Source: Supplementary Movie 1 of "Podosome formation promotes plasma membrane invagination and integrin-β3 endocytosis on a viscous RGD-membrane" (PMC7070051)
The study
The authors plate fibroblasts on a fluid supported lipid bilayer carrying RGD peptide, a ligand for integrin-β3, and study integrin-β3 and its ligand at cell-matrix adhesions, including the actin-rich adhesions called podosomes.

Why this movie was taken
It is part of the basic description of adhesions on this substrate. One live REF52 rat embryonic fibroblast is shown, with no drug or knockdown mentioned. Four greyscale panels, labelled left to right, show the same field: F-actin (BFP2-UtrCH), Dab2 (mCherry-Dab2, an endocytic adaptor that can bind the integrin-β3 tail), integrin-β3 (integrin-β3-GFP) and RGD (RGD bound to DyLight 680 neutravidin on the bilayer, so the membrane outside the cell also gives signal). Brighter means more of the marker. A white box marks the same example region in every panel. The images are time-lapse fluorescence, 10 s apart; the printed clock runs from 0 to 400 s. Movies were bleach-corrected and contrast-enhanced. Scale bar 5 µm.

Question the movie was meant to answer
How do the distribution and intensity of F-actin, Dab2, integrin-β3 and RGD at adhesion sites behave over time, and how do they relate to one another?

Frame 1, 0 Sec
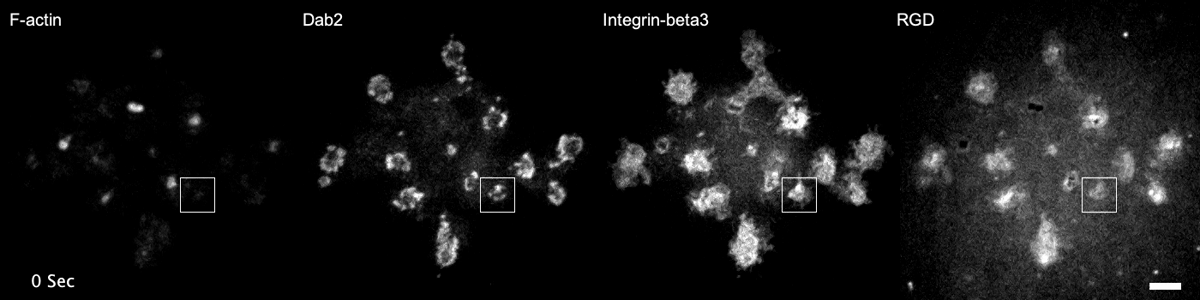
A fibroblast is gripping a ligand that cannot hold still. Integrin-β3 binds RGD carried on a fluid bilayer, so the cell can gather its ligand sideways, but the membrane offers little resistance to pulling. In other work, cells without such traction tend to form podosome-like adhesions instead of mature focal adhesions: a core of polymerising actin pushes on the membrane, surrounded by a ring of integrin and adaptors. Dab2 can bind the integrin-β3 tail and link it to clathrin-mediated uptake. The movie tests whether these parts build, exchange and disappear together.

The cell already has many adhesions, a dozen or so, mostly around its periphery. Integrin-β3 forms ragged, spiky-edged patches, and RGD is enriched beneath most of them above the surrounding bilayer, so the receptors have collected mobile ligand. Dab2 marks the same sites as beaded rings, narrower than the integrin patches. F-actin varies: it is faint at many patches, including the boxed one, but forms a few compact cores. Two of the brightest cores sit over holes in RGD, encircled by integrin-β3 with little Dab2. These cores probably press into the bilayer and displace the ligand, though local ligand removal is also possible. The sites may represent different stages, which one frame cannot order.

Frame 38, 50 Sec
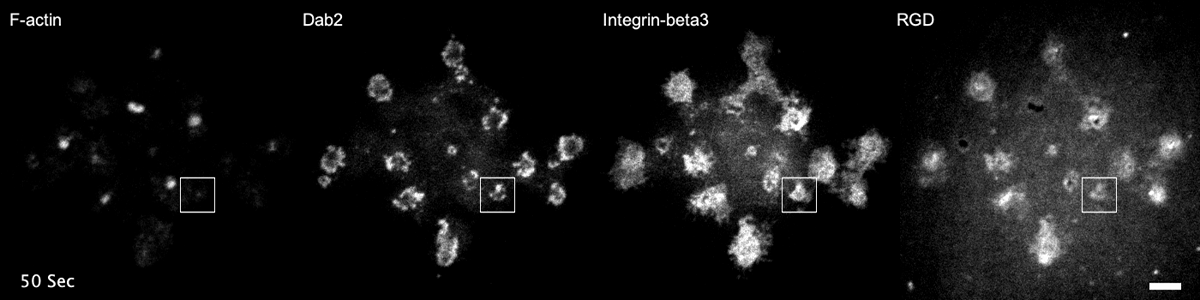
The adhesions hold their positions and overall composition for these 50 seconds, with only fine remodelling inside them. Dab2 stays as beaded rings on the integrin-β3 and RGD clusters, so its presence has not led to visible removal of any whole cluster. The boxed site keeps its integrin-β3, Dab2 and RGD with very little F-actin, showing that a cluster can persist without a strong actin core.

The bright actin cores also stay over their RGD holes, so the holes are sustained, as expected if continuing polymerisation keeps pressing the membrane down and ligand out, though the movie does not measure that force. An integrin-rich patch near the upper cell edge combines the two arrangements: an actin focus sits over a small RGD gap, while integrin-β3, Dab2 and RGD remain around it. Its integrin-β3 gap becomes somewhat clearer. The small central cluster of integrin-β3 and Dab2 also opens from a spot toward a tiny ring, perhaps an early rearrangement, but it is close to the resolution limit.

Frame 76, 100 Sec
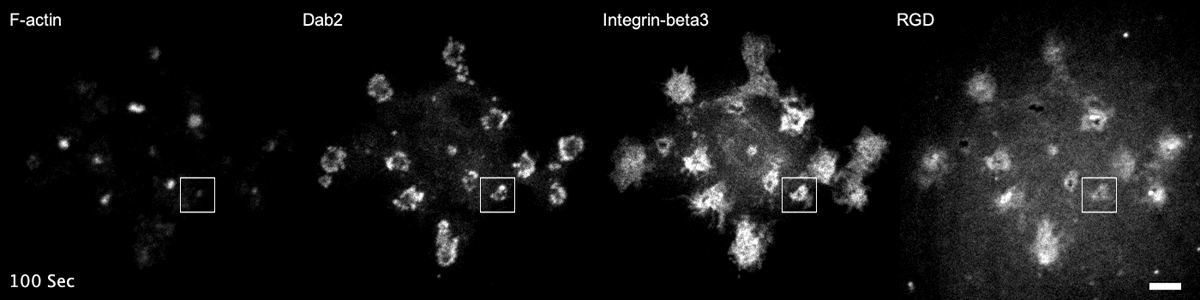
Several existing integrin clusters start to reorganise around actin, the boxed one only weakly so far. The peripheral adhesion just outside the boxed site goes furthest: an F-actin focus emerges from almost nothing by about 70 s, and by 90 to 100 s a small RGD hole lies beneath it, while its Dab2 ring stays. In the adhesion left of the cell centre, F-actin strengthens by about half and RGD under it begins to dim. At the boxed site a small F-actin focus, barely detectable at 50 s, becomes distinguishable by 90 to 100 s as the compact integrin-β3 patch opens a small central gap; RGD dims only slightly there and Dab2 remains. An integrin cluster can therefore acquire a podosome-like core. Actin polymerisation probably pushes receptors and mobile ligand outward, although ligand uptake could also lower RGD, and 10 s sampling cannot establish which change comes first.

The integrin-rich patch near the upper cell edge keeps its actin focus and now has a clearer, star-shaped integrin border around its gap. At the lower-left patch, thin integrin-bearing processes lengthen outward by about 80 s, then partly shorten, so membrane at the adhesion edge is moving while the Dab2 cluster stays put. The tiny central ring has not widened, so its earlier opening was probably fluctuation.

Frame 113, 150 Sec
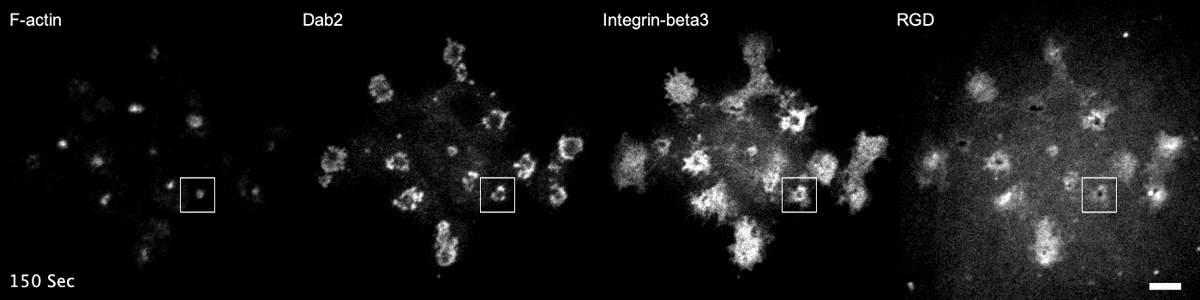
The boxed adhesion has now become a podosome-like unit. Its F-actin focus roughly doubles, RGD beneath it dims from about 120 s, the integrin-β3 patch rounds into a ring by about 130 s, and by 150 s Dab2 beads surround the core and RGD has a distinct dark centre. The gaps line up with the actin, as expected if the core pushes ligand aside; on similar bilayers, RGD depletion rises with core actin (PMC6800454). RGD around the core does not brighten in return, though, so ligand must either diffuse away or be partly taken up. Other clusters also gain actin. The adhesion left of the cell centre, which started earlier, keeps a strong focus over an RGD gap, the peripheral adhesion outside the boxed site keeps its hole, and the large lower adhesion develops a focus near its outer edge. Conversion is therefore not unique to one site.

Meanwhile the two older bare cores lose about a third of their F-actin, and their RGD holes persist but shrink along with it. Ligand therefore flows back about as fast as the core recedes at this sampling, so the hole probably depends on continuing actin support. The star-shaped adhesion extends an integrin-bearing spike by 130 s that partly shortens by 150 s, while its ring holds.

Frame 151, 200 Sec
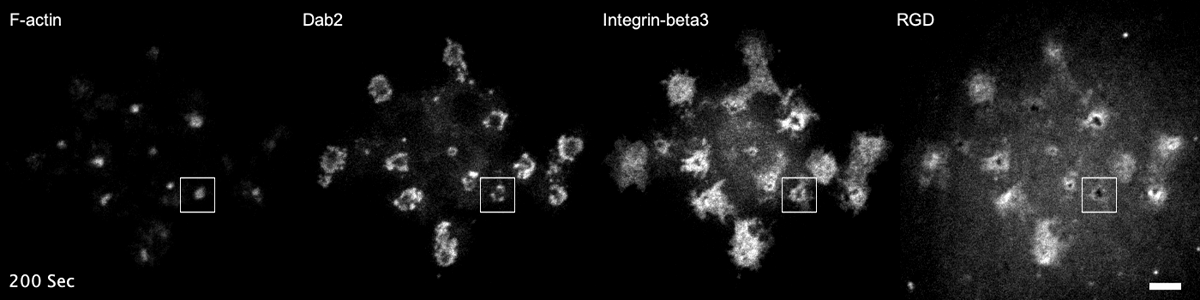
The boxed podosome-like unit passes into a new phase: its actin core keeps strengthening while the adhesive ring around it thins. As F-actin brightens and the RGD hole darkens, integrin-β3 fades modestly to a broken ring by 190 to 200 s, and the Dab2 beads and surrounding RGD weaken more. This moves the site toward the bare-core arrangement seen elsewhere from the start. Uptake could explain the loss, as could unbinding and sideways diffusion; no departing vesicles are resolved here. In a companion movie of the same study, RGD signal falls at an adhesion and rises 1 to 2 µm above it around the time its F-actin grows, so uptake is plausible.

The neighbouring cluster, toward the cell centre, is not converting anew. It has had a strong core since the start, and that core has now shrunk to less than half; from about 170 s a compact RGD and integrin-β3 gap sits under what remains. At the tiny central cluster, F-actin strengthens by about 180 s as integrin-β3 and Dab2 open into a small ring, perhaps the start of a slow conversion. The two older bare cores weaken further and their RGD holes shrink with them, one core losing an entire lobe while RGD refills that part of the hole.

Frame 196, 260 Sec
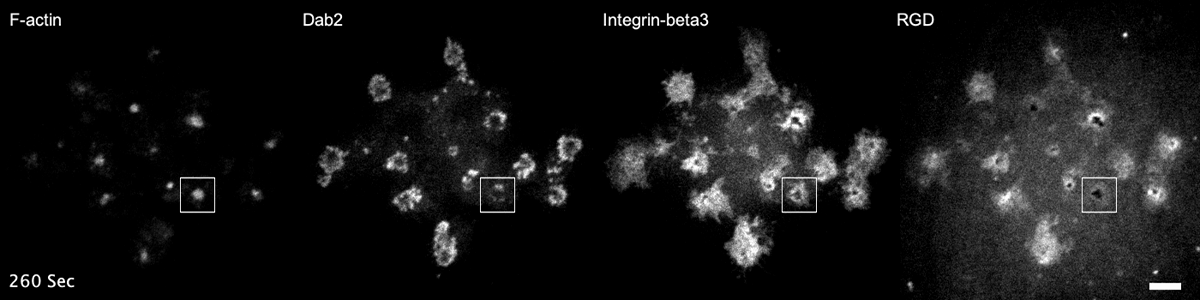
The boxed adhesion's parts are now separating: its actin core keeps growing and broadens, while Dab2 around it fades from distinct beads to a faint trace by about 250 s, except for one bead at its outer rim that stays. Surrounding RGD falls close to the bilayer level as the central hole widens, yet the integrin-β3 ring recovers from its dip by about 240 s and surrounds a larger, angular gap. Dab2 and clustered ligand are therefore lost far more completely than the receptor. The remaining integrin probably holds less RGD, although receptor uptake balanced by new arrivals would look similar.

Core growth alone does not expel Dab2. The star-shaped adhesion near the upper cell edge widens its integrin-β3 and RGD gaps around strong actin, but keeps Dab2 and bright RGD at its rim. The neighbouring cluster likewise keeps its ring, with a clearer RGD hole.

One of the older bare cores now comes apart. Its F-actin falls to a faint remnant, its RGD hole closes by about 220 s, and integrin-β3 fills the former gap, so the arrangement is reversible and ligand returns within tens of seconds of the actin loss. The other bare core stays slightly weaker, over a smaller but steady hole.

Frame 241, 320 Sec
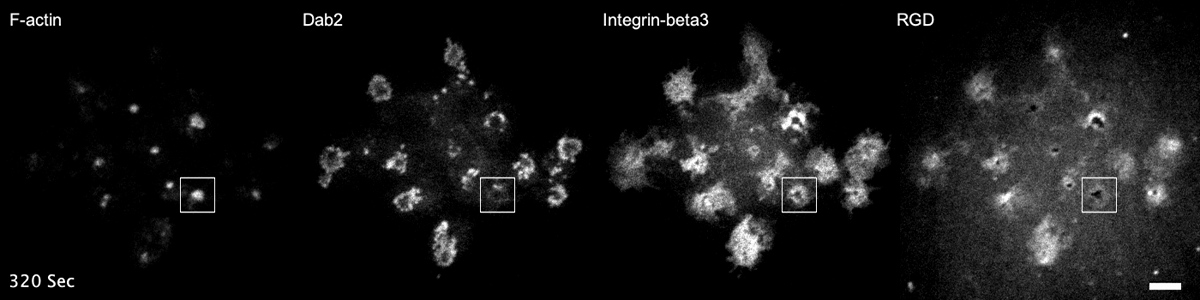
The cell completes another podosome-like unit while the boxed one settles into a Dab2-poor state. At the tiny central cluster, where a small ring was opening by about 200 s, F-actin more than doubles from 260 s and is a distinct focus by 280 to 300 s. The RGD spot beneath it acquires a dark, elongated centre, integrin-β3 remains as a small ring, and the Dab2 ring breaks into fainter fragments. Conversion therefore also occurs in small clusters, again pairing core growth with local RGD exclusion, and Dab2 may be leaving here too.

The boxed site keeps its growing actin core, dark RGD centre and dim integrin-β3 ring, with only one bead and traces of Dab2. Integrin has now outlasted most of the Dab2 for over a minute, so Dab2 is probably not needed in quantity to maintain the ring. The star-shaped adhesion may be starting a similar change: its core broadens, and its integrin, Dab2 and RGD rim becomes uneven, weakest on the side toward the boxed site.

Elsewhere actin fluctuates. Left of the cell centre, the focus fades to about 280 s as its integrin-β3 and RGD gaps become indistinct, then begins to recover. The large lower adhesion's focus dims without disappearing, and its clustered integrin, Dab2 and RGD stay.

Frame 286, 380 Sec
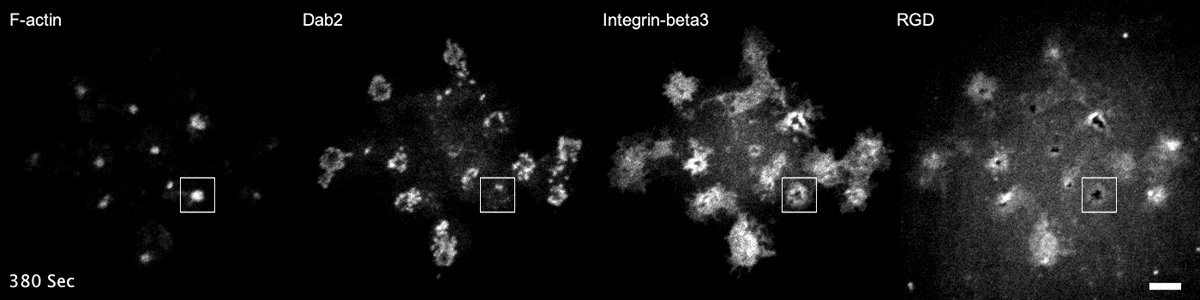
The cell's podosome-like units are going separate ways, and integrin-β3 and RGD follow local actin. Left of the cell centre, the recovering F-actin focus again carries a clear integrin-β3 gap and a dark RGD hole from about 340 s, so one adhesion can lose and rebuild this arrangement. The peripheral adhesion outside the boxed site does the reverse: its actin focus dims and RGD refills the hole, while its Dab2 ring is unchanged. A similar but slighter relaxation shows in the cluster beside the boxed site. Receptors and mobile ligand probably move back in as a core relaxes. A round, isolated peripheral adhesion on the opposite side of the cell now converts, its F-actin brightening over a new RGD hole inside an intact Dab2 ring.

The boxed core stays strong over its RGD hole, Dab2 remains as one bead and traces, and the integrin-β3 ring holds at a steady level. This argues against steady receptor removal; integrin is probably retained, or replaced as fast as it leaves, without matching Dab2 recruitment. In the large lower adhesion the existing actin focus brightens and broadens near the outer edge without visibly dispersing Dab2 or RGD, so its earlier dimming was not disassembly.

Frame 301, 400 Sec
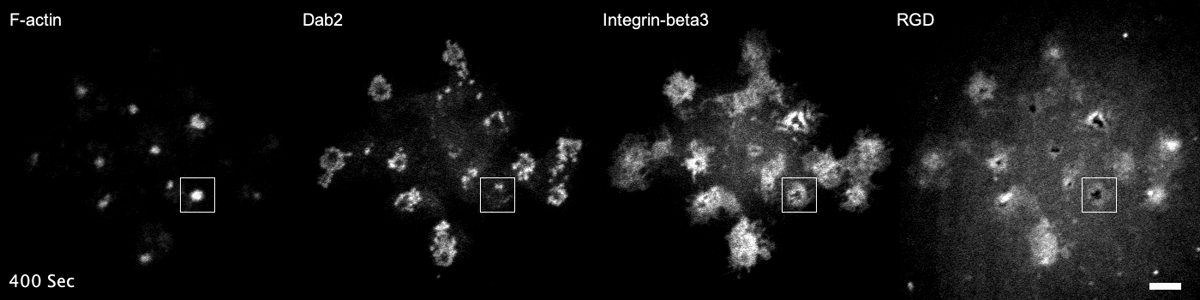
The cell ends the movie with its podosome-like units in different states, and most keep their organisation over these 20 seconds. The boxed site retains its strong actin core, which is no longer growing, and its RGD hole inside a dim integrin-β3 ring, with Dab2 reduced to one small focus and a faint halo. Integrin has therefore outlasted most of the Dab2 for well over two minutes, although this does not exclude a role for the remaining Dab2 or continuous receptor turnover.

Membrane at the rims is livelier. The adhesion left of the cell centre extends a thin integrin-bearing spike while its ring stays put, and the star-shaped adhesion forms short parallel integrin ridges on its inner side. Local protrusion probably drives these changes without dismantling the clusters. The tiny central RGD hole stays elongated beneath a persistent actin focus and the integrin ring now looks stretched along the same axis, consistent with actin shaping both receptor and ligand, but this is close to the resolution limit.

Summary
The fibroblast holds a mobile ligand by gathering RGD beneath integrin-β3 clusters, with beads of Dab2 on them, and some clusters reorganise around local actin cores. At 0 s many clusters, including the boxed one, have little F-actin; two bright cores already sit over RGD holes with little Dab2, and the star-shaped adhesion and the boxed site's neighbour already have cores with Dab2 around them. The boxed cluster gains an actin focus by 90–100 s and becomes a core with an integrin-β3 ring, Dab2 beads and a dark RGD centre by 150 s. The core then grows while Dab2 and surrounding RGD decline; by about 250 s Dab2 is one bead and a trace, yet the integrin-β3 ring, after a brief dip near 200 s, lasts to 400 s. Other sites convert at different times: a peripheral one by 100 s, the tiny central cluster by about 300 s and another peripheral one by 380 s. Conversion is reversible: one older core fades and its RGD hole closes by about 220 s, and the first peripheral site refills by 380 s. Growing actin probably pushes ligand and receptor aside, and some ligand is probably taken up, although neither was measured here.

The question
The movie answers this partly. Integrin-β3, Dab2 and RGD coincide at most clusters, whereas F-actin is uneven and changes most. Where a core grows, RGD darkens beneath it and integrin-β3 and Dab2 lie around it (boxed site, 100–200 s); where a core fades, the RGD hole shrinks with it. Dab2 falls at the boxed site as F-actin rises, while integrin-β3 is retained (150–400 s), and the tiny cluster's Dab2 ring also breaks up from about 280 s. The star-shaped adhesion keeps Dab2 longer despite strong actin, and peripheral sites with weaker cores keep theirs, so the inverse relation is not strict. One cell sampled every 10 s shows association, not cause, and cannot separate endocytosis from unbinding. Bleach correction and contrast enhancement limit intensity comparisons.

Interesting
1. Dab2 and integrin-β3 separate at the boxed site from about 200 s, and Dab2 is also sparse at the tiny cluster and part of the star-shaped rim by 400 s. Mature cores may exclude Dab2, or the remaining integrin may hold less RGD and recruit it poorly. I am fairly sure of the loss, but not of its cause. In a companion movie, clathrin light chain also fades at a site that gains actin and falls less at one that does not, so the clathrin machinery may leave with Dab2. Imaging both together with acute actin inhibition would test this.

2. RGD holes shrink together with actin at the older bare cores (100–220 s), with no delay resolvable at 10 s. Similar bilayer work attributes ligand depletion to pushing by the core (PMC6800454), but a companion movie shows RGD rising 1–2 µm above an adhesion around the time its actin grows. Pushing may clear the centre while uptake drains the ring. Confidence is moderate. Following ligand above the membrane during rapid Arp2/3 inhibition could separate these.

3. Integrin-β3 spreads as a sheet near the upper cell edge with little RGD enrichment, while separate Dab2 spots, few at first, are more numerous there by 320 s. The sheet may be unbound receptor, and the spots may be new or endocytic sites. Confidence is low. Active-integrin antibodies and clathrin co-imaging would help.

